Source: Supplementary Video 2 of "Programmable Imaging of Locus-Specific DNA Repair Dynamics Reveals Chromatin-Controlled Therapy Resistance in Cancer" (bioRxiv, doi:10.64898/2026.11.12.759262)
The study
The authors build GLIDRE, which labels a non-repetitive genomic site in living human U2-OS osteosarcoma cells, cuts the DNA nearby and films the repair response there. They use it to compare repair dynamics between loci and conditions.

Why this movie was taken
It is part of the demonstration of GLIDRE at a non-repetitive locus, apparently the chromosome 2 site of the matching figure. Green is the CRISPR-guided elastin-like protein droplet (split Venus) marking the locus. Red is 53BP1-HaloTag (JF646 dye), a repair protein that accumulates around double-strand breaks. AsCas12a, induced by heat (43°C, 20 min, before imaging), is directed to cut about 2–10 kb from the labelled site. Single panel, only 15 by 15 pixels, seemingly a close crop around the locus. By the general methods, widefield, 100x objective, 37°C, maximum projection of a z-stack (±3 µm, 0.5 µm steps). 28 frames; frame interval and pixel size are not given, and no clock or scale bar is visible.

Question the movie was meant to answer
How does the 53BP1 signal at the labelled locus behave over time after cutting is induced?

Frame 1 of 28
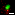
The system is one stretch of chromatin, apparently on chromosome 2, in a living U2-OS nucleus. CRISPR-guided elastin-like proteins condense there into a droplet whose split Venus marks the locus, while heat-induced AsCas12a is directed to cut 2–10 kb away. From other work, a double-strand break activates ATM, which phosphorylates H2AX; MDC1, RNF8 and RNF168 then lead to ubiquitination of H2A, and 53BP1 binds that mark together with H4K20 methylation (PMC7666136, PMC3509127). 53BP1 can spread far beyond the cut, restrains end resection and favours end joining, and its focus normally dissolves after repair. Accurate rejoining restores the target, so Cas12a could cut again. The movie asks when 53BP1 gathers beside the droplet, and whether it stays.

At this point the locus is labelled but carries no strong repair focus. The Venus droplet is compact, and 53BP1 forms only a weak, diffuse patch that trails away from one edge of it, with the rest as faint as a dispersed nucleoplasmic pool. One intense, point-like spot sits where this patch meets the droplet. The display is scaled to that spot, so the patch is stronger than it looks. The spot alone could be noise, but the patch around it is above background. It may be an early focus at the cut, lying off-centre because the droplet's bulk holds the break to one side, or a neighbour overlapping in projection. Persistence and growth would favour a break response.

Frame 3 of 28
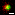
53BP1 is now gathering at the labelled locus, which strengthens the case for a break response over the chance fluctuation I considered earlier. It enriches first as several spots along the droplet edge that carried the original one. By the latest frame it overlaps much of a neighbouring flank of the Venus droplet and extends beyond it, while the opposite flank stays mostly 53BP1-poor.

The probable cause is a Cas12a cut whose ubiquitin marks are spreading along the flanking chromatin, creating more binding sites that capture 53BP1 from the nucleoplasm. That would explain a one-sided, patchy zone larger than the cut itself. The change of side could mean that the droplet and its tethered chromatin turned relative to each other, or that new chromatin was recruited as the first spot weakened. Projection cannot show whether 53BP1 enters the droplet or lies above or below it, and a separate focus drifting in remains possible. The droplet itself stays compact, so the locus is still marked.

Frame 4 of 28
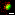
53BP1 stays enriched at the labelled locus, still on the same flank of the Venus droplet, but it has weakened: its excess over the droplet is down by roughly 40% from the previous frame, although the display, scaled anew to each frame's brightest point, hides the fall. The association has outlasted a single frame, which favours a repair response, although a nearby focus overlapping in projection remains possible. The remaining enrichment is more broken up: part still overlaps the droplet's 53BP1-rich half, while separate spots sit along its border and around the adjoining edge. The opposite flank remains 53BP1-poor.

53BP1 probably exchanges between modified nucleosomes and the nucleoplasmic pool while the underlying chromatin flexes, which would reshuffle the bright patches without new damage; in other cells, 53BP1 in compact foci recovers with a half-time of about 20 s (PMC12461648). Net release, or movement out of focus, must account for the fall, so this interval shows no further spreading. The droplet remains a single compact body, so the locus can still be followed.

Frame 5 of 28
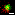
53BP1 remains at the labelled locus but has shifted around it. The spots that bordered one edge of the Venus droplet have mostly faded, while a band now overlaps the opposite edge and continues into patchy signal outside the droplet. A separate overlap persists within the droplet's outline, closer to its middle. Loss on one side offsets gain on the other, so this looks more like redistribution than clear net recruitment. Probably the 53BP1-bound chromatin moved or turned relative to the droplet, with exchange from the nucleoplasm adding to the change; noise in such dim, pixel-sized patches could also contribute.

I earlier read the one-sided pattern as probable spreading from the cut, but 53BP1 is also scarce well beyond the droplet's poor flank, so a nucleolus or the nuclear border there could explain it equally well. The droplet looks less compact and more uneven, perhaps from reshaping or rotation, yet still marks one locus.

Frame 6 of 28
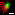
53BP1 loosens into a broad, uneven zone along the 53BP1-rich flank of the labelled locus, rather than leaving it. The band that overlapped the droplet's lower end weakens modestly, and the signal now reaches from the droplet's facing half out into the neighbouring nucleoplasm. The most intense spots farther away are isolated points at the edge of the view, so they are weak evidence for a separate accumulation. A mature focus would stand out sharply and stay compact, which is not seen here. The droplet has shifted slightly and regained a more compact form, so the locus is still marked.

The far side stays nearly empty of 53BP1, which fits a nucleolus or the nuclear border next to the locus, though a one-sided zone of modified chromatin would look the same. The brighter surroundings come partly from a change in display range, so a true nuclear rise is not shown. 53BP1 exchange on chromatin that is spreading out, nuclear movement or a small focus change could each produce the looser zone. A response to a cut remains possible, but is not established.

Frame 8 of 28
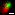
53BP1 gathers from scattered patches into one broad focus against the labelled locus. First it collects around one end of the Venus droplet, overlapping it. Then it forms a more continuous body just outside that edge, with a narrow zone of overlap, and the strength of this body nearly doubles over the last step. The surrounding nucleoplasm only seems to dim, because each frame is displayed against its own brightest point. This is therefore net accumulation, not just a merging of existing patches, and frame 6's doubt about a break response looks too cautious.

Probably, ubiquitin-marked chromatin around a Cas12a cut is retaining more 53BP1, and 53BP1's self-association, seen at breaks in other U2-OS-derived cells (PMC7666136), helps build the body. The side-by-side arrangement would fit damaged chromatin lying against the droplet. 53BP1 over the droplet's core is about as strong as over its margin, so exclusion by the dense condensate is not evident. A change in focus could still contribute to the gain, and a neighbouring focus moving in alongside is possible; continued travel with the droplet would argue against it.

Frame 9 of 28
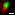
53BP1 stays beside the labelled locus, but the broad focus outside the droplet has lost nearly half its peak strength and loosened into a patchy cluster. Its strongest part is now a small spot right at the Venus droplet's border, on the same side as before, and weaker patches trail away from it and line the adjoining flank. The overlap with the droplet itself is nearly unchanged, so the loss is mainly from the body outside.

The droplet and the 53BP1 cluster have both moved in broadly the same direction, which is what damaged chromatin physically linked to the locus would do. This is only weak support, because the 53BP1-poor zone beyond the opposite flank also widens, so the whole nuclear region may have drifted and would carry an unlinked neighbour along too.

The loosening probably reflects chromatin flexing and 53BP1 exchange, or a slight focus change, rather than completed repair, since much 53BP1 remains. A loose, fluctuating accumulation fits better than a stable, compact focus; in other cells, amorphous 53BP1 foci also change shape and move while compact ones stay put (PMC12461648).

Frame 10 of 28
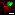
The labelled locus makes its largest move so far, and 53BP1 travels only part of the way with it. The Venus droplet swings back toward the 53BP1-poor side, reversing its last displacement and going beyond it, and the 53BP1 cluster shifts in the same direction by about half as much and stays on the same flank. Having moved in shared directions both out and back, they look more like linked neighbours than a chance overlap, though drift of the whole nuclear region would look similar.

Their contact has loosened. 53BP1's strongest spots now sit just outside the droplet, at the near end of a patchy band, and its excess over the droplet has dropped to about a third. The band itself is also weaker than the last cluster, so some 53BP1 has probably been released or moved out of focus, besides the separation. Flexible chromatin between droplet and break could allow the gap, but movement between the two channels' exposures could too.

The droplet is no longer compact: it has a dimmer lobe facing 53BP1 and a brighter one away from it. Possibly the soft condensate is being stretched by moving chromatin, or replicated sister loci are separating; motion during the z-stack could also produce this shape, so splitting isn't established.

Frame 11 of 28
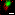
53BP1 is back in direct contact with the labelled locus, as a tighter cluster against the same flank. The broad band of the last frame has narrowed into an uneven patch abutting the Venus droplet, and a second strand touches the adjoining flank with slight overlap. The patches along the far end of the band have faded, so this looks more like regrouping than net recruitment.

The gap closed mainly because the droplet moved back toward 53BP1, whose cluster barely shifted. That weakens my earlier suggestion that the two move together. A partner that separates a little and then returns would still fit break-flanking chromatin on a flexible tether, though two loci jostling in one neighbourhood could do the same.

The droplet again has one dominant bright core, so the two lobes of frame 10 were probably transient deformation or motion rather than separating sister loci. Weaker Venus extends away from the core on the side opposite the main 53BP1 patch, perhaps a trailing part of the condensate or out-of-focus material.

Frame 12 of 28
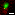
53BP1 still lies beside the labelled locus as a loose cluster, of about the same strength as in the last frame. It only seems to thin, because one intense, isolated spot at the droplet's tip sets the display range. Venus and 53BP1 coincide at that spot, perhaps where break-flanking chromatin meets the condensate, but it stands far above its immediate surroundings without any halo, so noise is as likely.

The droplet moves toward the 53BP1-rich side, and the main cluster shifts in a broadly similar direction and somewhat farther, opening a partial gap. This restores some of the support for linked motion that frame 11 weakened, but drift of the whole nuclear region remains possible.

The droplet narrows at its tip and looks less even, so reshaping is likely; its brightness cannot be compared because each frame is scaled separately. The faint patches that now dot the formerly empty side are no stronger than background noise shown with a lower black level, so they do not argue against a nucleolus or nuclear border there. No loss of 53BP1, and so no repair, is shown by this step.

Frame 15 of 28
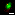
53BP1 beside the labelled locus falls to its lowest level so far, then regroups weakly. The loose cluster breaks into sparse patches that hardly rise above background, and by the latest frame a weak, curved band has re-formed against the droplet's usual 53BP1-rich flank. Over the last step the band travels with the droplet toward the formerly 53BP1-poor side. That fits break-flanking chromatin tethered to the locus, though regional drift would look alike.

I gave the strong spot at the droplet's tip too much weight in frame 12: similar point-like spots now appear well below the droplet, then across from it, then on its opposite edge. A repair focus would hardly hop around the locus like this, so they are probably detector noise, kept by the maximum projection. They also set the display range and so exaggerate how dark 53BP1 looks, but the low level holds against the noise as well. Release of 53BP1 from chromatin or a move out of focus could cause it; completed repair is not shown, since some returns.

The droplet tightens, then elongates as it moves, probably reflecting a soft condensate pulled by chromatin motion or blurred during the z-stack.

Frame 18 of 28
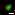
53BP1 shifts from beside the labelled locus to overlapping it, with a modest gain on the droplet itself. The curved band first broadens into a patchy zone against the usual 53BP1-rich flank. It then largely disperses as the Venus droplet moves back toward that side, and 53BP1 coincides with the droplet's core. By the latest frame, an elongated patch overlaps one half of the droplet and a second lines the adjoining edge, while the former band has gone. The level is still only about half of the first gathering in frame 3.

Break-flanking chromatin has probably swung above, below or against the condensate, with 53BP1 exchange adding to the change; projection cannot show whether 53BP1 enters it. The band did not simply follow the droplet, so frame 15's case for linked motion weakens, though 53BP1 remains at the locus.

An intense distant spot stays put for two frames while the droplet moves, so it is probably a separate focus or a detector artefact, not this locus's response. Because it sets the display range, the 53BP1 on the droplet looks weaker than it is.

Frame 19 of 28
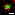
53BP1 keeps about the same modest level at the labelled locus; it has changed pattern rather than grown. The frame looks much brighter only because the intense distant spot that set the last display range has gone, so weak signal is now shown near full strength. The elongated overlap gives way to two patches within the droplet's usual 53BP1-rich half, and a new streak abuts the opposite edge. Patches this weak stand only a little above the noise, so their exact shapes should not be trusted.

The brightest Venus core looks poor in 53BP1, but averaged over the droplet, core and margin carry similar amounts, so exclusion by the dense condensate is not supported; strong Venus simply masks it. 53BP1 exchange and small movements of break-flanking chromatin around or across the condensate are enough to explain the new pattern.

The spots at a far corner are much weaker than the vanished one, so they too are probably background. The Venus core shifts modestly toward the 53BP1-rich flank and remains one body.

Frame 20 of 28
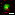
53BP1 at the labelled locus regroups without strengthening, and may have weakened slightly. The two patches in the droplet's usual 53BP1-rich half have largely gone, leaving a weaker one near its upper end. The main signal now runs from beside the Venus core across the droplet's edge into a broad, dim zone outside, roughly where the new streak had appeared relative to the core.

The core moves toward the usual 53BP1-rich flank, but the 53BP1 signal shows no clear matching shift, so this step adds little to the case for a tether. A faint pair of spots across from that flank does not follow either, though spots this dim may be noise.

The 53BP1 patches partly overlap the core here, as expected if break-flanking chromatin lies above, below or against the condensate. The locus still carries only a weak, shifting association, well below the stronger gatherings in frames 3 and 8. The far-corner spots have faded, so they were not a stable focus.

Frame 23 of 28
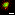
53BP1 rises sharply at the labelled locus and stays high, in the clearest sustained enrichment so far. The excess over the droplet more than doubles in the first step and then holds across all three frames. In that first step 53BP1 already covers the whole droplet, with a diffuse cloud outside, although a strong spot at the droplet's edge sets the display and makes the overlap look modest. In the next frame the cloud shrinks and the 53BP1 is confined mostly to the droplet, while the distant nucleoplasm stays dark.

In the last frame the overlap looks weaker over the Venus core, but only because a new intense spot at the border sets the range; core and margin both remain strongly enriched. The droplet has moved, and this 53BP1 has moved with it by the same amount, which favours chromatin tethered to the locus over a passing neighbour, though regional drift remains possible.

Probably, modified chromatin around a Cas12a cut is retaining more 53BP1 and lying across or around the condensate. The break may be new, after earlier rejoining, or the old one may have come back into focus. Frame 8's side-by-side picture now looks too narrow, and the broad overlap argues against strict exclusion, although projection could stack the two.

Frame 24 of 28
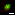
53BP1 stays over the labelled locus but at a reduced level, about 30% below the last frame. It looks almost gone because an intense, point-like spot beside the Venus core sets the display range; beneath that, 53BP1 still covers most of the droplet, core included. The droplet has made a clear move, and this overlap has gone with it while the area it left is now largely empty of 53BP1. That supports break-flanking chromatin tethered to the locus, although some outlying patches also appear displaced in roughly the same direction, so regional drift remains possible.

The intense spot lies across from last frame's border spot. A weaker spot lies farther out, near where that border spot would be if it had partly followed the droplet. The new spot is therefore probably noise or brief clustering, rather than one focus crossing the locus.

Exchange, partial release or a small focus change could explain the fall. Venus is displayed against its own peak, so its brightness cannot tell these apart, though the droplet looks more diffuse. Completed repair isn't shown, since most of the enrichment persists.

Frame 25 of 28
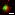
53BP1 increases again around the labelled locus, as a broad, curved band hugging one flank of the Venus droplet. Display range is nearly the same as in the last frame, so the gain is real: the excess over the droplet and its immediate surroundings rises by roughly 60%, almost all of it in the band. The overlap with the droplet is maintained rather than lost; the core still carries about as much 53BP1 as the margin, though strong Venus masks it. The previous fall was therefore not lasting disassembly.

The droplet has moved away from the side where the band lies, and the band sits near the droplet's previous margin on that side. Frame 24's support for a tight tether is therefore weaker: break-flanking chromatin probably stays attached loosely enough for the condensate to slide partly off it, though a neighbouring focus remains possible.

The spot beside the core has vanished and a stronger one appears far from the droplet, as expected of noise. More retention of 53BP1 on modified chromatin near the cut is the simplest reading of the gain, with return of material into focus as the alternative.

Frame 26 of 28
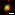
53BP1 draws in over the labelled locus instead of bordering it as in the last frame. Signal that hugged one flank now covers much of that half of the Venus droplet and part of its adjoining end, while the zone just outside weakens. The total on and around the droplet does not rise, so this is compaction or redistribution rather than further recruitment. The brightest Venus core looks greener, but carries as much 53BP1 as the margin.

The droplet shifts back toward the side of the band, and the strongest 53BP1 region also moves, by a similar amount and partly in the same direction, rather than staying still. Break-flanking chromatin on a loose tether, reshaping together with the condensate as it slides back, would explain both. Projection could still stack the two signals.

The outer end of the band has broken into weak spots, in line with material drawing in or being released there. The intense distant spot stays put while the droplet moves, so my reading of it as noise was too quick: a separate focus or fixed detector artefact fits better.

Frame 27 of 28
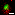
53BP1 withdraws from most of the labelled locus, and what remains regathers as a patchy cluster just beyond one end of the Venus droplet. The excess over the droplet falls by about half, leaving a weak arc outside the formerly rich flank, while patches beyond the adjoining end strengthen. Display range hardly changes, so this is a real loss at the droplet. The new cluster is itself weaker than the previous overlap, so redistribution alone does not account for it.

The droplet shifts slightly away from both the old flank and the new cluster. Two small 53BP1 spots at its border with the cluster move roughly with it, as points of contact with break-flanking chromatin might, while the rest does not follow. A loose tether, with net release of 53BP1 and the condensate reshaping, probably fits best, but a neighbouring focus or a focus change could look similar. One step down cannot show completed repair.

The intense distant spot has vanished from its former place and another lies farther along the crop edge, opposite to the droplet's shift, so frame 26's fixed artefact is unlikely; noise or a separate mobile focus remains possible.

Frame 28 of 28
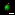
53BP1 largely leaves the labelled locus in this last step. The cluster beyond one end of the Venus droplet shrinks to a dim patch touching that end, and the arc along the usual 53BP1-rich flank disappears as the droplet shifts toward that side. Only faint overlap remains inside the droplet. The 53BP1 display range is almost the same as in the last frame, so separate scaling does not explain the fall. Venus stays compact and sharply outlined, so gross defocus is unlikely too, although the 53BP1 could lie at another depth.

Probably 53BP1 was released from modified chromatin, or the loosely tethered region dispersed. Frame 27's cluster was therefore not a settled focus. The intense spot now at the droplet's opposite tip is point-like and isolated, so I would not call it a new focus.

With frame 27, this makes two successive drops from the high level of frames 21–26. That could be the start of resolution, but 53BP1 also fell to a similar low around frames 14–15 and came back, so it cannot be read as repair or as the end of the response. Overall, 53BP1 associates with the locus in repeated, uneven rises, which fits a fluctuating break response without proving one.

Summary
In this living U2-OS nucleus, a CRISPR-guided condensate marks one chromatin site, and heat-induced AsCas12a is directed to cut 2–10 kb away. From other work, chromatin around a break gains ubiquitin marks that retain 53BP1 (PMC7666136), which exchanges with the nucleoplasm and disperses after repair. Only frame numbers are available for timing. Each frame is displayed against its own brightest point, so apparent brightness misleads; the levels below allow for this.

The Venus droplet persists through all 28 frames, moving and changing shape. 53BP1 begins as a weak patch at its edge (frames 1–2) and rises to a first peak over the droplet in frame 3. It declines through frames 4–7, then forms a strong body beside the droplet in frame 8. It drops from frame 10 to a low around frames 13–15 and recovers modestly in frames 16–20. In frame 21 it more than doubles over the droplet and stays high through frame 26, apart from a partial dip in frame 24. It then falls by half in frame 27 and largely leaves in frame 28. This probably reflects retention and exchange on mobile, damaged chromatin.

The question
The movie answers this partly. 53BP1 associates with the labelled locus in at least two rises: an early, uneven one (peaks in frames 3 and 8) and a later, sustained one (frames 21–26), separated by a long low. Its position also changes, from beside the droplet (frame 8) to across it (frames 21–23).

The recurrence favours a response to a nearby cut, but one locus without an uncut control cannot exclude a neighbouring focus, focus drift or noise. In other U2-OS work, nuclei had about six 53BP1 foci without induced cutting, and some overlapped the chosen locus (PMC12664897). The low signal in frame 28 is no higher than in frame 1, but the earlier low reversed, so completed repair is not shown. Without a frame interval, no rates follow.

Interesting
53BP1 returns strongly in frame 21 after a low of many frames. Repeated cutting and rejoining could do this, and repeated cleavage is documented for Cas9 (PMC8904484), but axial motion or exchange could too. Confidence in repeated cutting is low. Switching off Cas12a after the first focus, while measuring cut and rejoined DNA, would test it.

The droplet and 53BP1 often shift in the same direction (frames 22–24), and more so than chance pairing would give, yet sometimes slide apart (frames 10–11, 24–25). Break-flanking chromatin may be flexibly tethered to the condensate. Confidence is low to moderate, because regional drift and channel timing matter. Simultaneous two-colour 3D tracking, with a nearby uncut locus as reference and cuts at different distances, would test it.

53BP1 sometimes lies beside the Venus core (frame 8), which might suggest that the condensate excludes it. Against this, the core carries about as much 53BP1 as the margin in frames 21–26. In the authors' companion movie of a TetR-GFP array, 53BP1 also sits beside the label for most of one long rise and decline, so a side-by-side focus does not need this condensate. The offset may instead reflect where the cut lies relative to the label. Confidence is low because projection stacks signals. Super-resolution 3D imaging with smaller droplets, or a non-condensing tag at the same locus, would test it.

